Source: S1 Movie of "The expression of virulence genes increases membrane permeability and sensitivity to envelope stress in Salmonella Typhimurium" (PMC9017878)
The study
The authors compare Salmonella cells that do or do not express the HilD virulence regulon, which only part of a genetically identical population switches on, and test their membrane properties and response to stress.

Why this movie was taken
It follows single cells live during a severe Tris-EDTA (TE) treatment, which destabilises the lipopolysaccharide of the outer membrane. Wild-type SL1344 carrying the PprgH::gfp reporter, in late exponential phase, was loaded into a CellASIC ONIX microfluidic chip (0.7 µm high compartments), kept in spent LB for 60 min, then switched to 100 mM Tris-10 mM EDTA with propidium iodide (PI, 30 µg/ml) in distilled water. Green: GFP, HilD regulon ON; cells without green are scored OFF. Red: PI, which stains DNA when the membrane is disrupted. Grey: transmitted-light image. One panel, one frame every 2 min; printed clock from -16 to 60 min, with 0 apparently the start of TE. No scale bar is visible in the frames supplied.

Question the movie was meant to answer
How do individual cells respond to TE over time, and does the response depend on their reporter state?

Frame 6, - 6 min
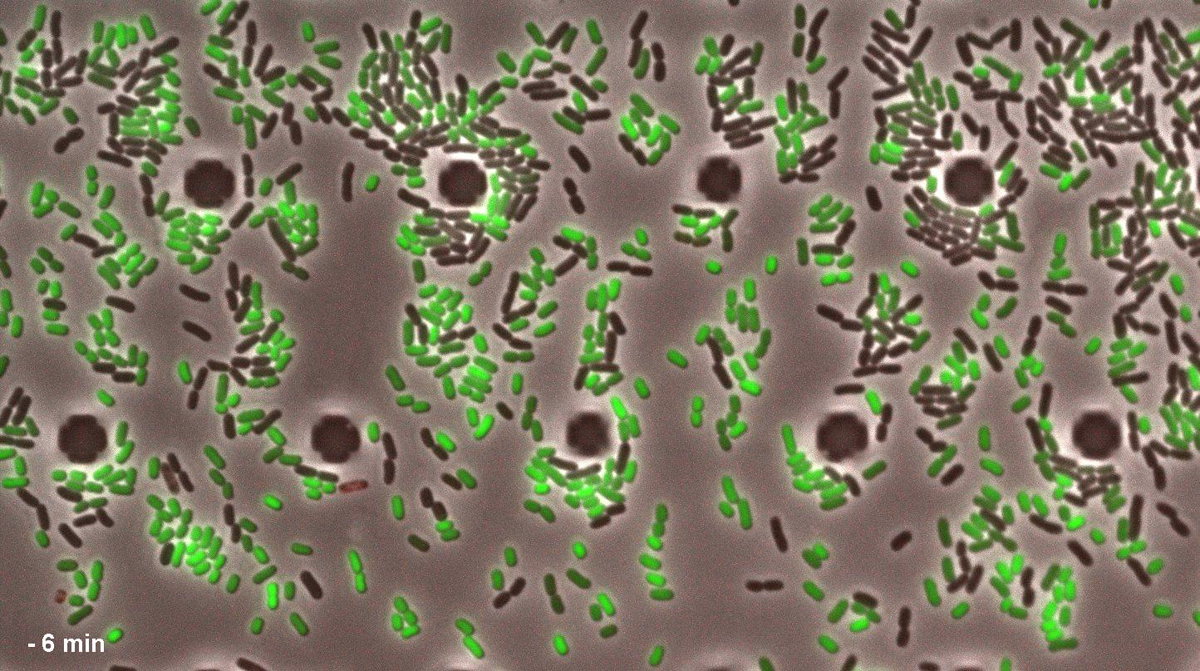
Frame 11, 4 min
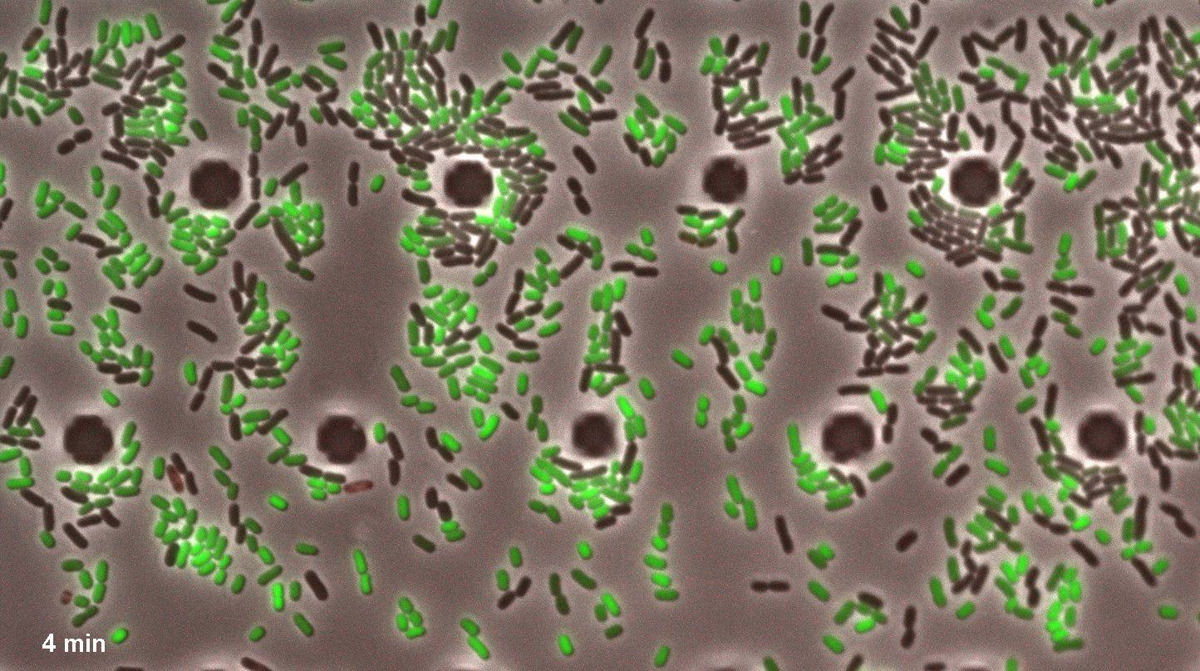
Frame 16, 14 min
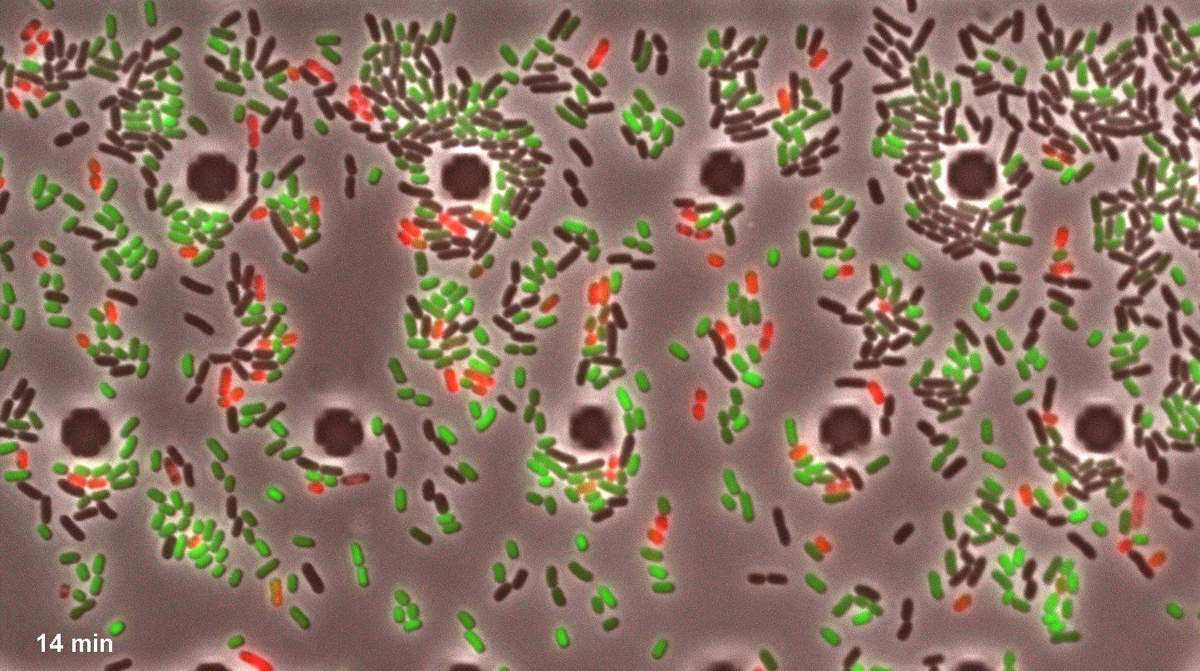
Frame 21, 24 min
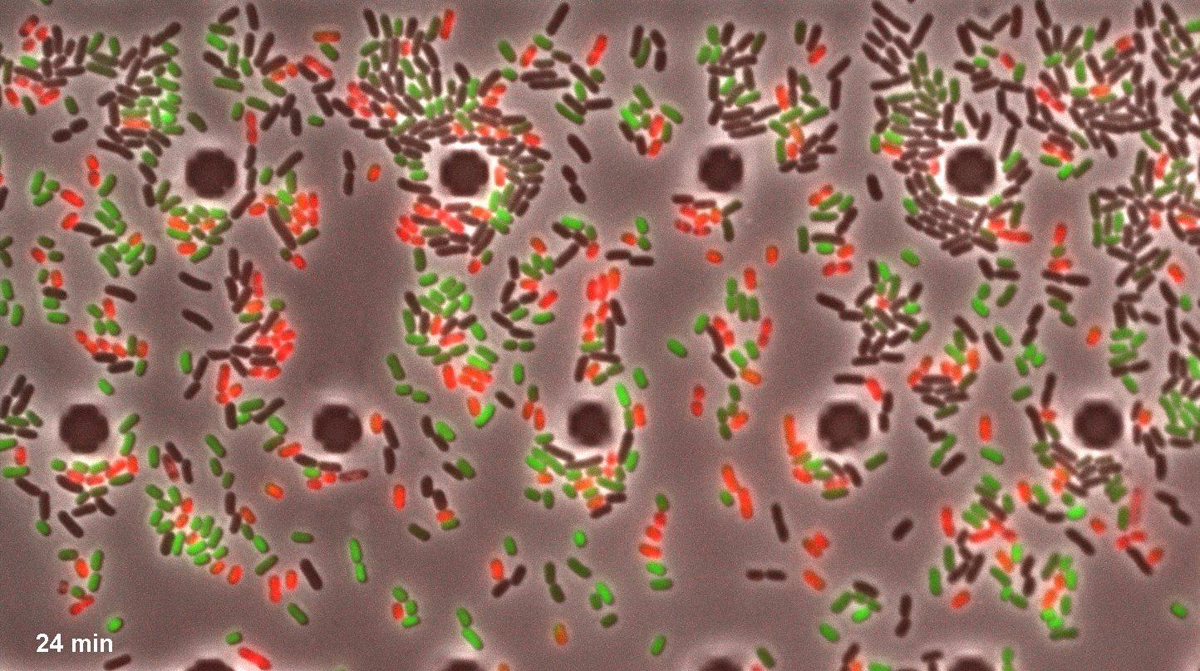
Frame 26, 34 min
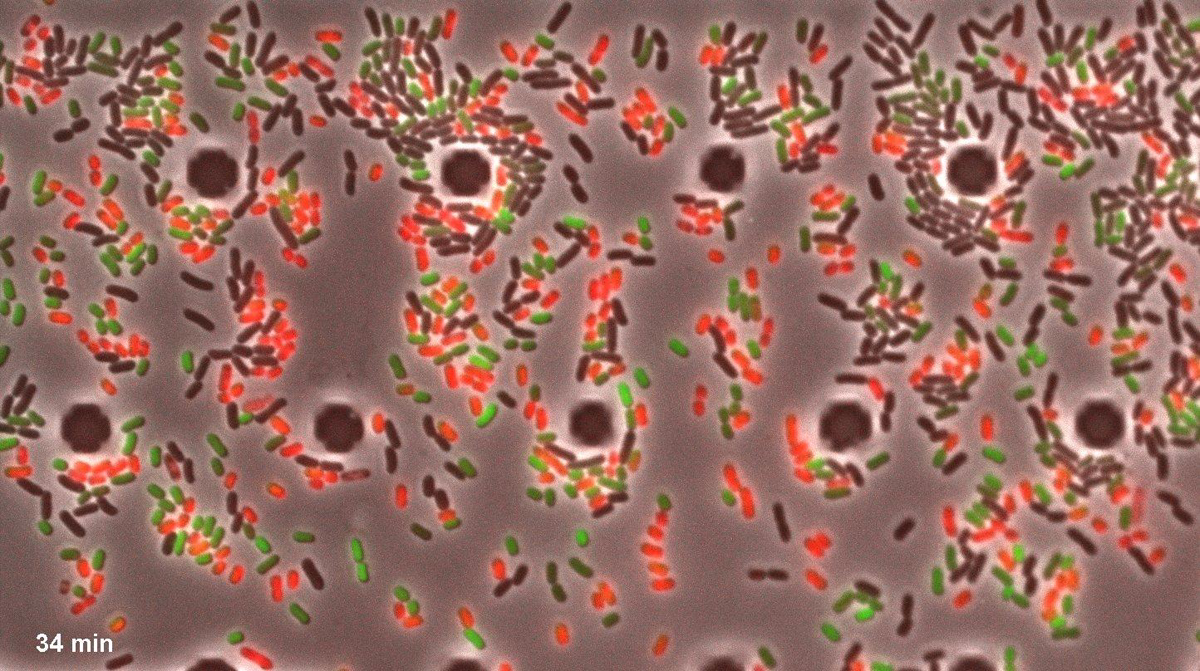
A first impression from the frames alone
Whole ON patches fail in local bursts while similar ON patches hold. The column above the third lower post is mostly GFP-retaining at 12 min, and several members admit PI together by 14-16 min. The ON side of the cluster between the first upper and second lower posts converts largely between 16 and 20 min, while its OFF members stay sealed. In contrast, a small ON group to the lower right of the second upper post keeps GFP in most members until about 54 min. Touching ON cells were also measured as failing closer together than chance (about 17 against 22 min apart). Inherited envelope state, local TE exchange, or damage passed between neighbours (released lytic enzymes, phage or colicin-like products) could each cause this. The sparing of touching OFF cells argues against a purely local chemical front, unless the susceptibility is specific to ON cells.

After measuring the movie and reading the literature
End-to-end joined bacteria tend to fail together
In one movie of virulence-expressing Salmonella in a membrane-stripping buffer, cells touching end to end (possibly sisters) lost membrane integrity closer together in time than cells of equal reporter brightness, while other close neighbours showed little or no such link, and whether this is inherited or passed across the joined ends is untested.

The test that would decide the cause, comparing separated sisters with unrelated touching cells by lineage, cannot be run here: divisions were not followed, and there is one movie and one field. What follows is a timing correlation with an inferred cause.

Salmonella expressing the HilD virulence programme die more readily in Tris-EDTA. The first reader saw ON patches fail in bursts while a similar one held. The early patches exist: in the column above the third lower post, seven of eleven ON units fail at 10-18 min; in the mixed cluster all eleven fail between 8 and 30 min, and none of the seven OFF cells scored at the two sites fails. The 'spared' group does not hold: members redden at about 22, 30 and 42 min, leaving about two green at 54. A field scan finds the column unusual in one of nine settings, and patch-to-patch variance is within chance.

Failure is abrupt, PI entry and GFP loss coinciding in 99% of ON cells scored, and brighter ON cells fail earlier. The raw neighbour synchrony was inflated by single rods split in segmentation. After merging, end-to-end pairs still fail 10.9 min apart against 16.6 for GFP-matched partners, 44 of 66 within 10 min, and septated pairs timed by GFP loss agree. Whether both members fail at all is not significantly linked (69 of 92). Other contacts show a borderline excess, non-touching ones none in timing.

A death does not visibly provoke the next through ordinary contacts: observed over expected is 0.99, and a doubling would have been seen, though a weaker effect might not. Fixed shared susceptibility suffices for the doublets. But evidence for inheritance over pole contact is mixed. Separated, collinear, equally bright pairs share fate (18 of 19) without significantly closer timing; end-touching pairs of unequal brightness are also synchronous, which favours contact. OFF cells touching ON cells fail no more often overall (12/142 vs 14/246), with a small later excess resting on seven events.

My reading, slightly better than even, is sisters sharing an envelope state not captured by GFP, with brightness and chance making the rest of the patches. The paper reports ON-selective death and GFP loss; I found no pair timing in what I read, and S7 Fig was not supplied. Lineage-clustered stress response is known in E. coli under streptomycin, so this is a modest new case of a known kind.

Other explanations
1. Damage passed through ordinary contacts (enzymes, phage, colicin). Against: observed/expected failures within 4 min of a non-end neighbour's failure 0.99 (17 events; null 0.67-1.48); 0.85 on ON-only contacts, where a simulated two-fold effect gives 1.5-2.7 and 1.5-fold gives 1.06-2.32. Smaller effects are not excluded. The test detects doublets (2.19, 19 events, p<1/300). SL1344 carries four prophages whose SOS-induced lysis releases colicin Ib; untested here. About 7%.
2. Coupling across a joined pole (mechanical, shared envelope, or damage passing). Supported by synchrony in end-touching GFP-dissimilar pairs (p=0.03) and no timing effect in all separated collinear pairs. Not excluded; about 25%.
3. Local TE exchange or position. Against: no x or y gradient (rho 0.05, -0.04), no timing link in non-touching neighbours. About 8%; a very local effect at the column is possible.
4. Segmentation and PI glow: shown to inflate the raw effect. Does not explain clearly septated doublets (41 both failing, 10.7 vs 16.2, p=0.002; GFP timing 11.3 vs 16.6, p=0.001).
5. Chance choice of striking patches: likely for much of the patch impression (one of nine maximum scans significant).
6. Shared cytoplasm: would give zero lag; only 4 of 61 septated doublets had it.
7. ON-to-OFF spread: 12 of 142 OFF cells touching ON failed vs 14 of 246 others (p=0.30); none within 4 min of a neighbour. A later excess (2.11, seven events, p=0.02) goes against complete sparing of OFF cells.

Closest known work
Nearest: PMC3527273 (opened in passages): E. coli under streptomycin; stress response clusters by sub-lineage, with pre-stress predisposition and memory proposed to involve membrane permeability. Same: kin-related stress fate in clonal bacteria under time-lapse. Differs: antibiotic, real lineages, generations; it also stresses divergence between sister progenies. Left as new: minute-scale correlation of TE failure between end-to-end HilD-ON cells beyond reporter level, in one movie.
PMC9017878 (source, opened in passages): ON state sensitises to TE; no pair timing found.
PMC6173691 (opened in passages): SPI-1 ON and OFF lineages; no envelope death timing.
PMC7374059 (opened in passages): prophage lysis and colicin Ib in SL1344 in CellASIC; mitomycin C and iron limitation.
PMC5007472 (abstract opening only): live PI perfusion for death timing.
Other searches showed nothing on sister-correlated TE/EDTA failure in titles or openings.

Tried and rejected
Raw touching-pair synchrony: many pairs were one rod split by segmentation. Contagion through ordinary contacts: null, power checked. Field gradients: null. Patch-level heterogeneity: not beyond chance in most windows. Within doublets, brighter or shorter member first: 38/63 and 38/62, not significant. Pre-TE septum brightness to confirm recent division: unchanged. Separated-pair and GFP-dissimilar-pair tests to split inheritance from pole contact: mixed, no decision. First segmentation filled enclosed groups and was replaced. S7 Fig: not supplied.

